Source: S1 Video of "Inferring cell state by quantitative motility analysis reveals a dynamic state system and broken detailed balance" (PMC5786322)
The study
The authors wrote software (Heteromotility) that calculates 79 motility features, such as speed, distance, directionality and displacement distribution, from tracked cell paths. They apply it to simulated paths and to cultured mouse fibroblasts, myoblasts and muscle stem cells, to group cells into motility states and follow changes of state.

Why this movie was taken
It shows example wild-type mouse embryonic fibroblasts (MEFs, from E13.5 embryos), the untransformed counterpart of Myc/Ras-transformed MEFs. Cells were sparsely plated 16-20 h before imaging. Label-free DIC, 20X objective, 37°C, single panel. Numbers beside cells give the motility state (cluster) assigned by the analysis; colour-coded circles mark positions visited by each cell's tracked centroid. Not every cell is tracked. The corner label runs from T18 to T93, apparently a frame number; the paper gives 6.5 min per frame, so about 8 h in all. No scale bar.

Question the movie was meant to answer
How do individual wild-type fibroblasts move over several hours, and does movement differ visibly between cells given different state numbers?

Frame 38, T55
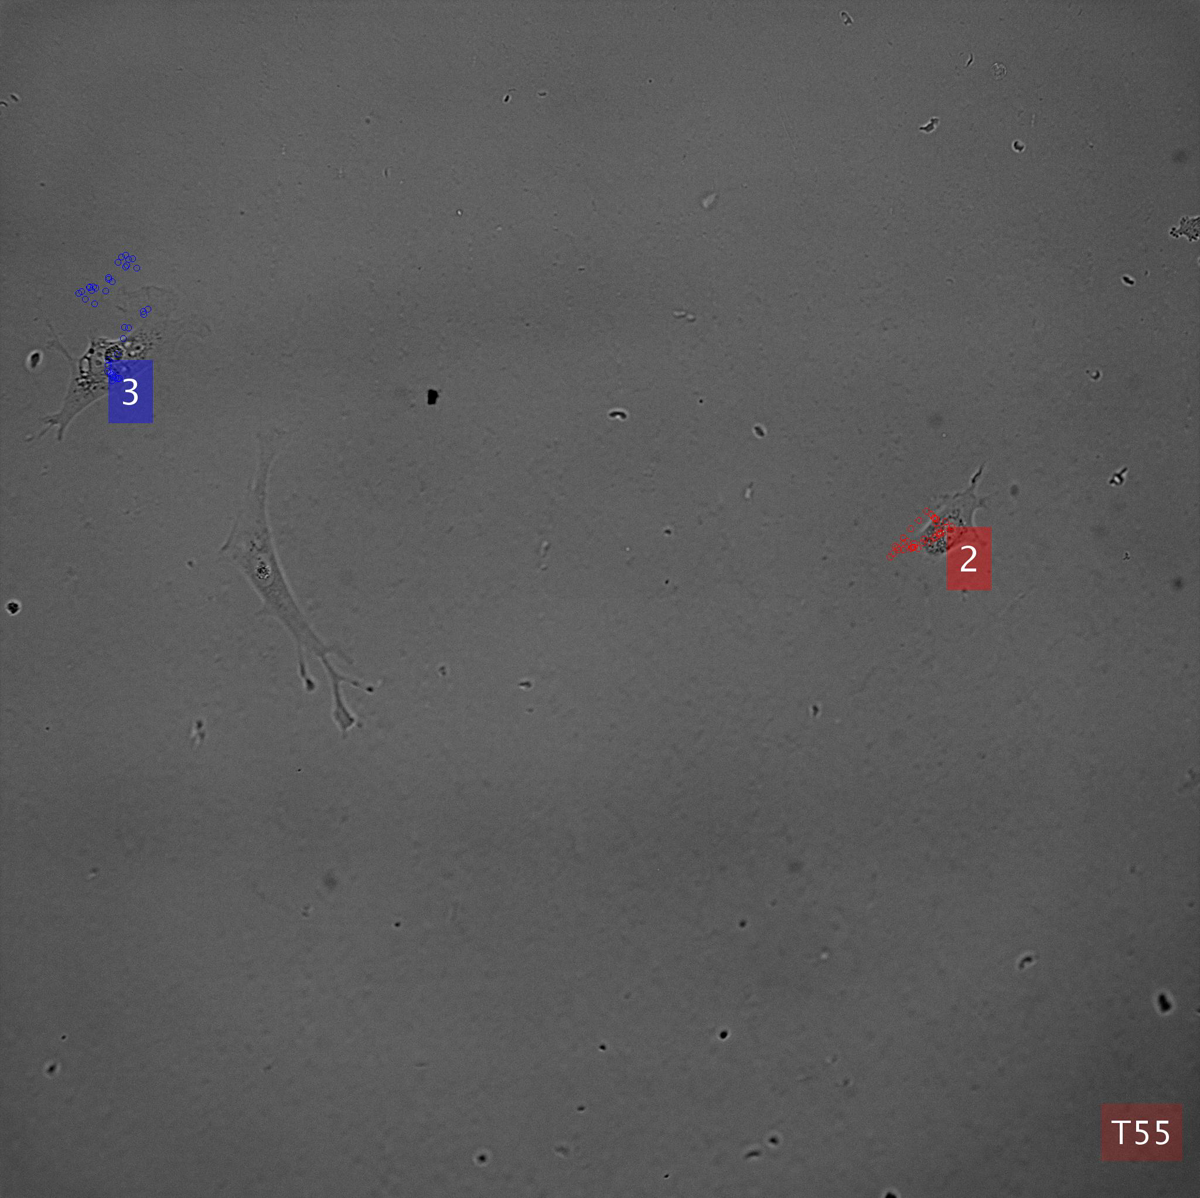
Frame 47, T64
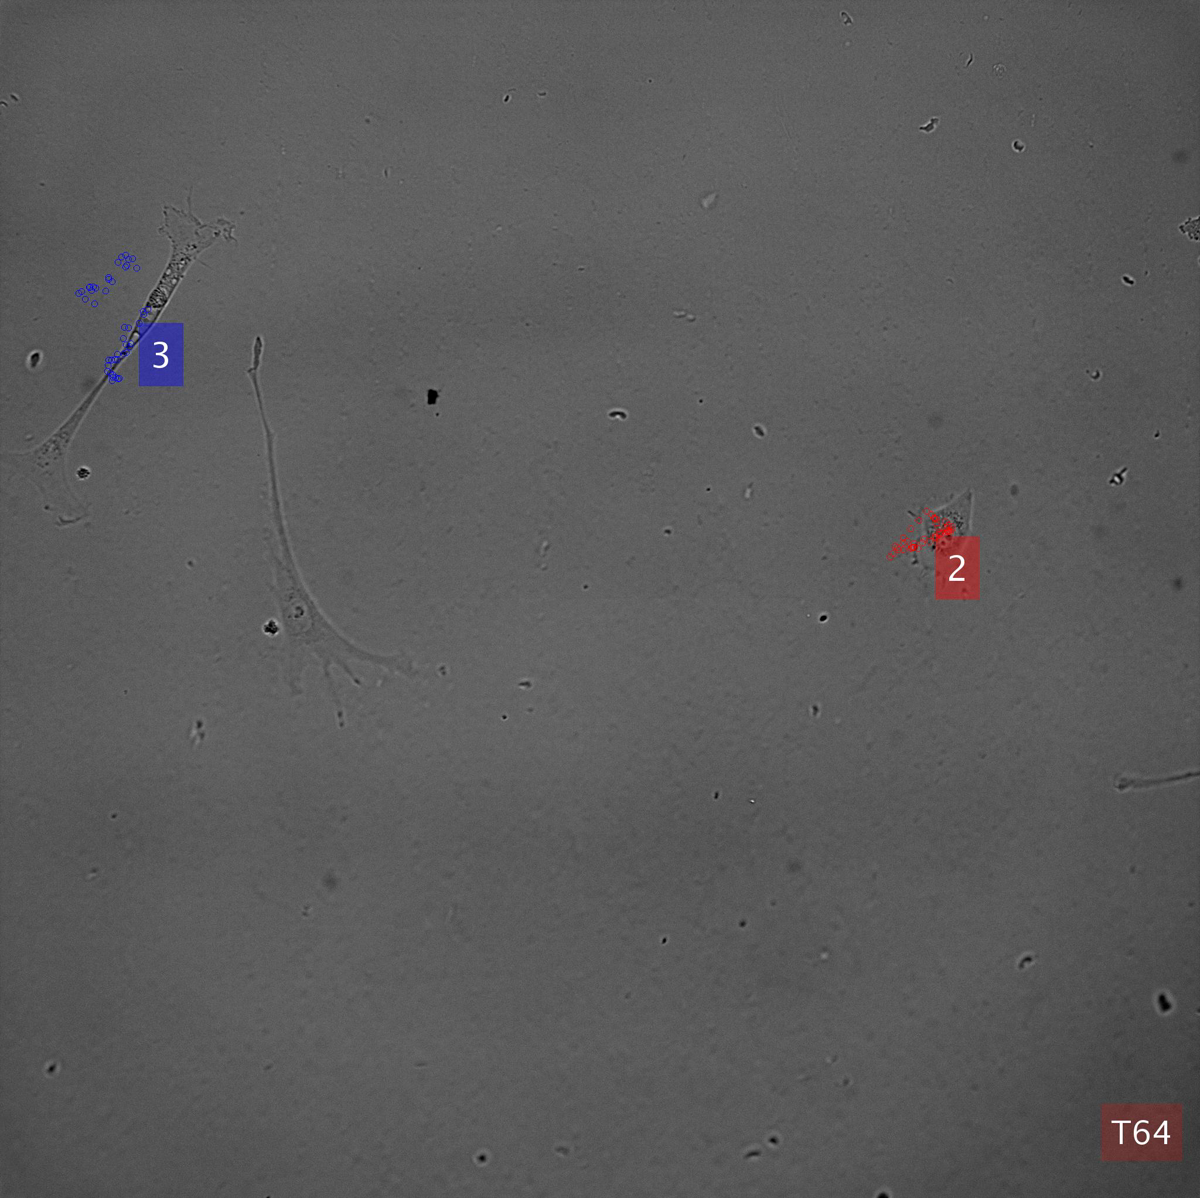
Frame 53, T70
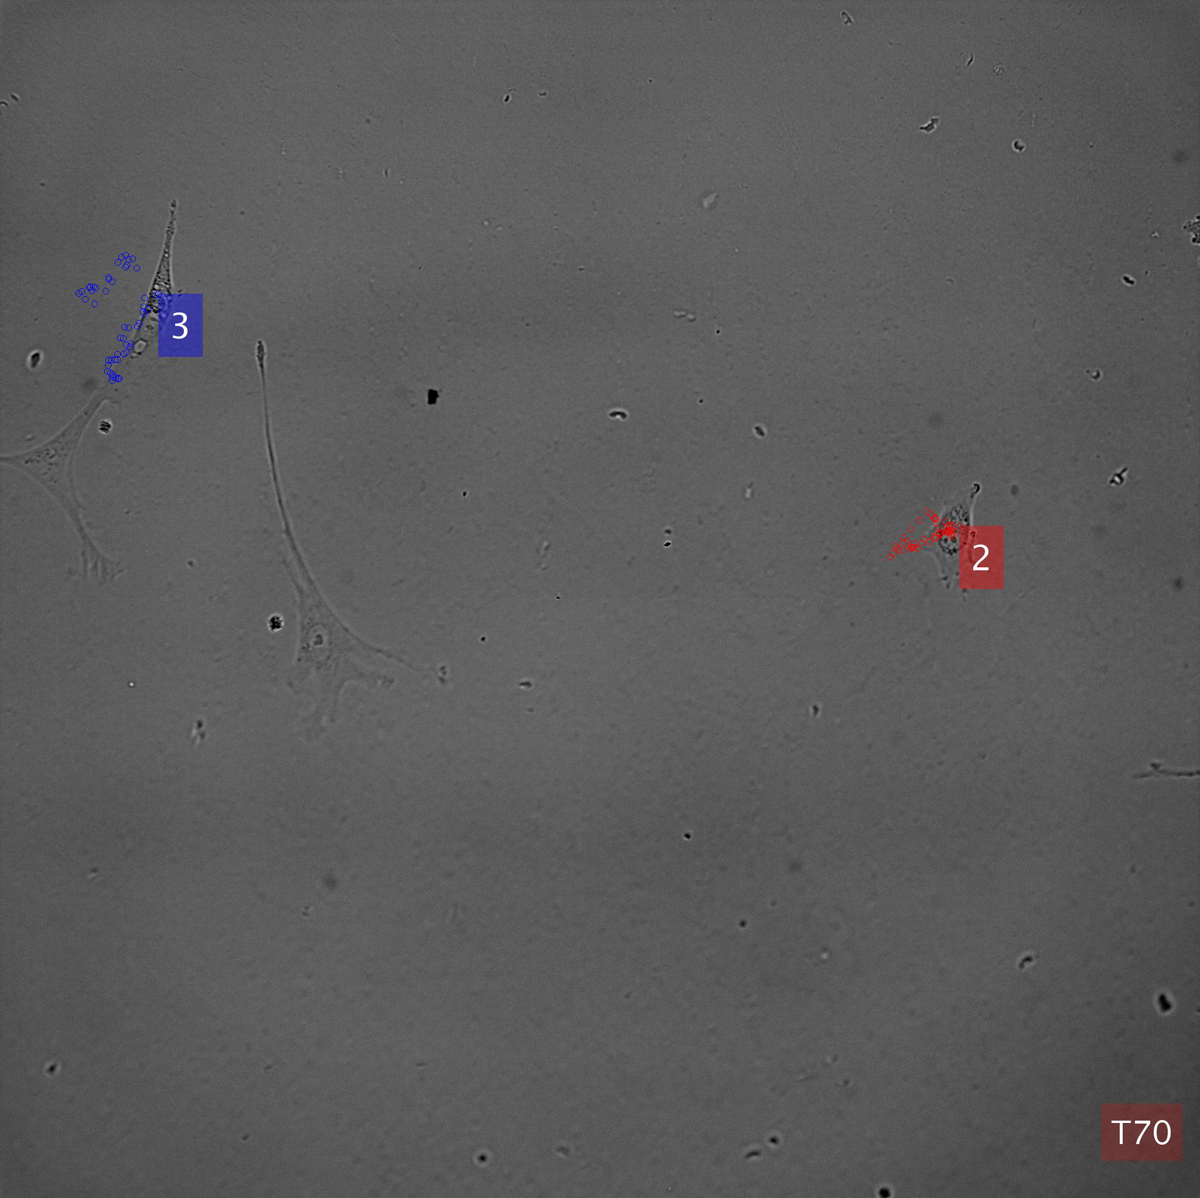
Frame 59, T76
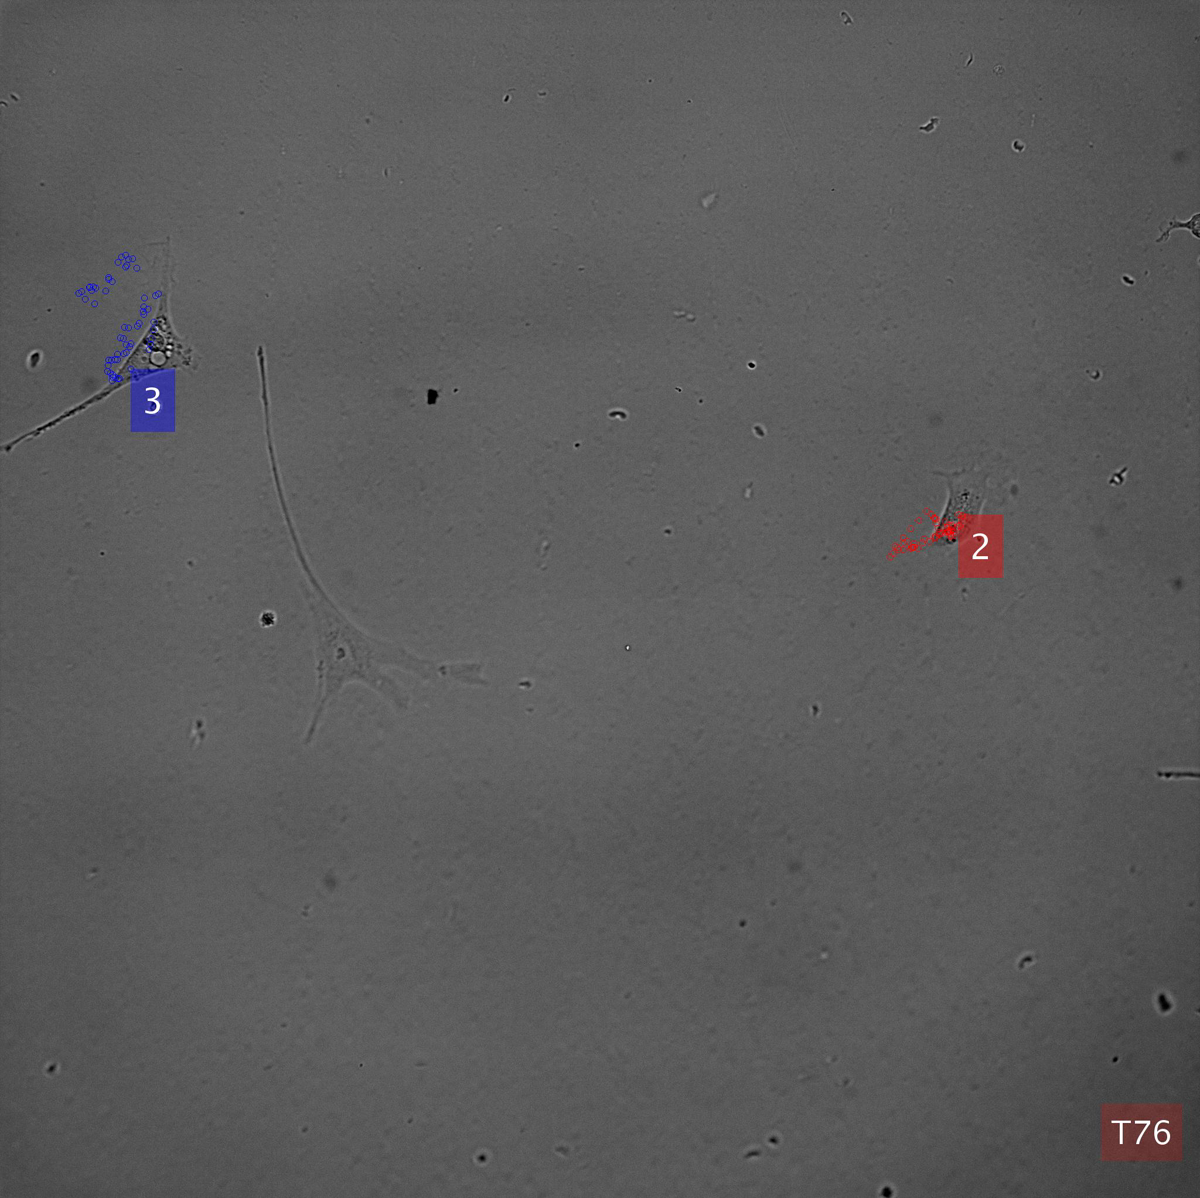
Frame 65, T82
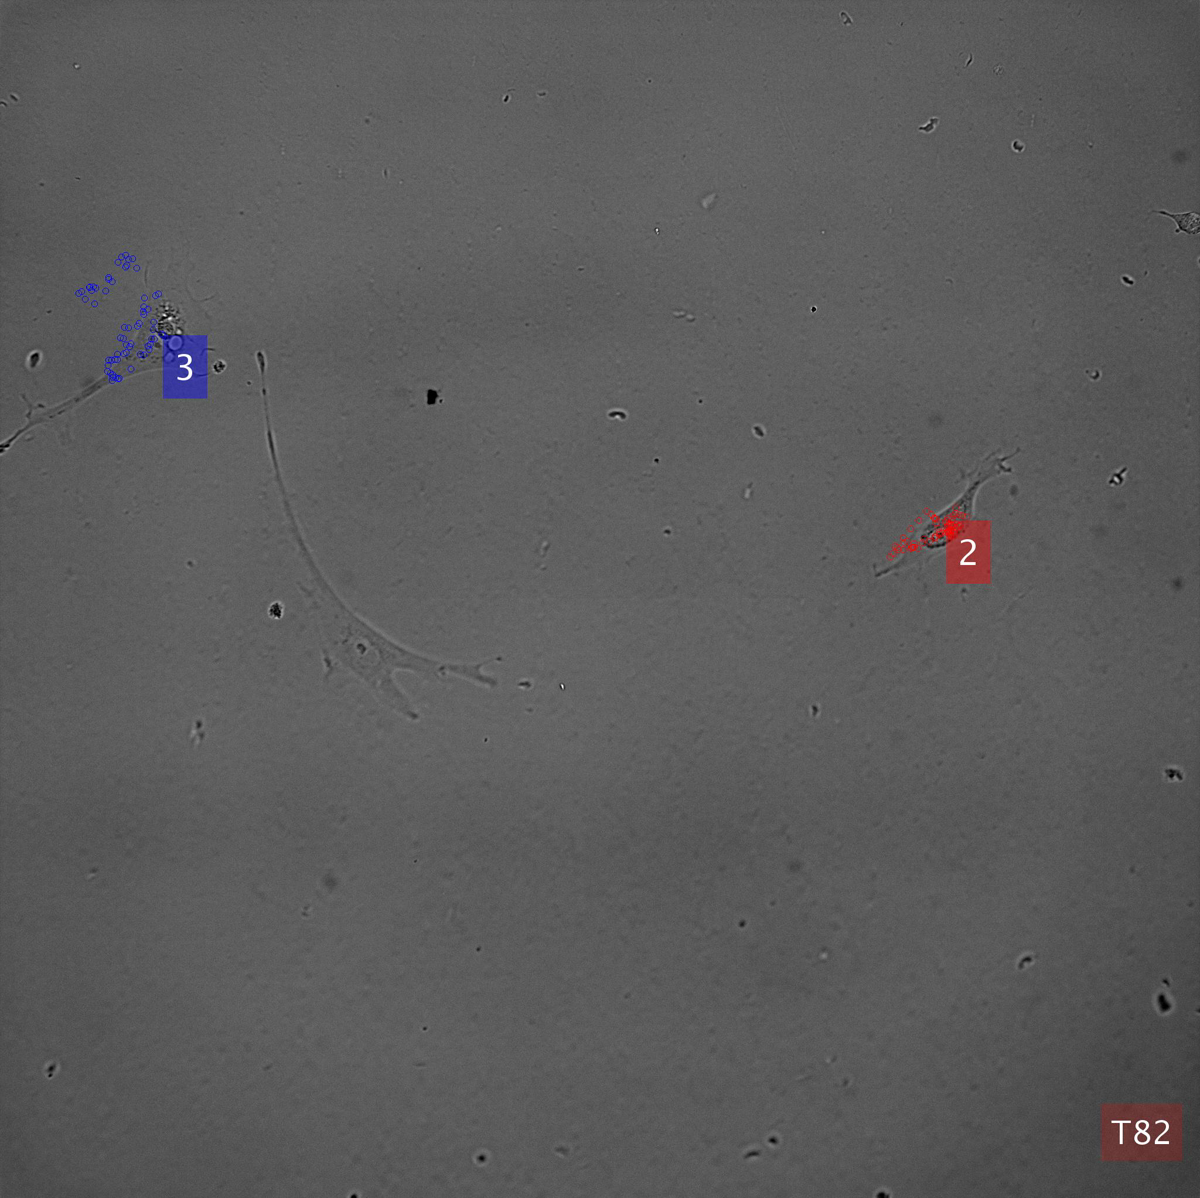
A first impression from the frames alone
A small dark clump crosses the dish on a persistent path, outrunning every fibroblast. Seen: a compact granular clump enters from the field edge around T54 and moves in much the same overall direction until T93. It passes along the state 3 lobe and shaft, then close to the untracked cell's rear tip. By eye, its net path is about twice the net distance travelled by the untracked cell's nucleus in the whole movie, covered in about 4 h. It moves before touching any visible cell. It slows beside the state 3 lobe and shaft (about T67-T75), then speeds up again. Nearby debris stays put, so stage drift does not explain it. Inference: it could be loose debris carried by slow convection and briefly held by the cell surface. It could also be a motile cell fragment or small cell, or debris pulled by threads too thin to see. The notes do not mention it.

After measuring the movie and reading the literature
Drifting speck is probably loose debris
A dark speck that crosses part of the dish faster than the fibroblasts in this movie is most likely loose debris, jostled by heat and carried by a slow drift, because other specks move much the same way elsewhere in the dish.

The weakest point first: a direct check of flow beside the clump did not reproduce its motion. The 11 usable specks near its path drift by an amount not distinguishable from zero, and the rightward half of the clump's drift is missing from them. They are few, short-lived and partly next to cells, so this limits rather than overturns the reading below.

A small dark granular clump enters from the left edge at frame 37 and is one object in all 40 frames to the end. It travels 405 pixels net along a 612-pixel path while three fixed marks move about one pixel. The untracked fibroblast's nucleus moves about 187 pixels in the whole movie, so the comparison made by the first reader is right. The claimed slowing beside the state 3 cell is not supported: such a run of short steps is common when step order is shuffled (P=0.28).

The path looks purposeful because a steady drift adds to random jitter. With mean drift removed, successive steps are uncorrelated (0.08). The clump shows a different face from frame to frame and no protrusions. Its jitter suits a passive particle: assuming the full camera sensor is shown, its diffusion is 0.37 of the free value for its size, and small specks in the same movie give 0.42 of theirs. A reduction of that order is expected close to the dish floor (established knowledge).

Other loose specks drift too. In the same frames, 43 tracks elsewhere in the field move up and right at about 4.8 micrometres per frame, against 5.8 for the clump. Over the whole movie 15 of 19 moving tracks head within 90 degrees of it, but only 9 within 45, and their pooled drift is half as fast. None of them goes as far. In S5 Video, 8 of 8 tracks share a heading; clear drift was seen in that 1 of 5 other movies.

A second similar clump was carried with the untracked cell and then left in place from about frame 47. Brief contact or pulling of the first clump therefore cannot be excluded.

Seen: the track, the tumbling appearance, and other drifting specks. Untested: what the clump is made of, and what drives the flow. The source paper says tracks of non-cellular objects were removed by eye; nine of its figures were opened and none shows debris. The nearest opened paper, PMC6233481, labels dead cell debris in similar recordings. Nothing new in kind remains: this is most likely passive debris, a nuisance for tracking.

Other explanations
Motile fragment or tiny cell, about 5%. For: directed path, rightward drift not seen in neighbouring specks. Against: no polarity or protrusion seen, tumbling, uncorrelated drift-removed steps, jitter of passive size. No membrane or DNA dye, so not tested directly.
Pulled or briefly held by cells or unseen threads, about 6%. For: it turns right as it passes the state 3 cell, and a second clump was carried with the untracked cell. Against: it moves before visible contact; slowing is not significant (P=0.28).
Stage drift, about 1%: fixed debris moves about 1 px.
Mislinked particles, about 1%: one isolated similar clump in each frame.

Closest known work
Nearest opened: PMC6233481 (opened by word search), phase-contrast C2C12 tracking data with a label for dead cell debris that persists in the sequence. Same: debris among tracked cells. Differs: no drift or diffusion analysis in the passage read. Left as new: only this clump's measured track, not a new kind of event.
PMC5786322 (source, opened): removes non-cellular tracks; does not describe moving debris.
PMC11355451 (not opened): stage drift, a cause excluded here.
PMC13056362 (not opened): separating directed from Brownian tracks; method only.
Near-wall Brownian motion and medium flow are established knowledge; searches 27, 29, 34, 35, 37 found no paper on debris drift in such wells.

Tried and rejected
Local tracer test: did not reproduce the clump's drift, underpowered. Step correlation between the two clumps (x 0.16, y -0.52): uninformative, the second is stuck. Displacement histograms peaked at zero from stationary detections. Slowing near the lobe: not supported. Checks stopped on script errors and were rerun. Beads and dyes cannot be tested here.

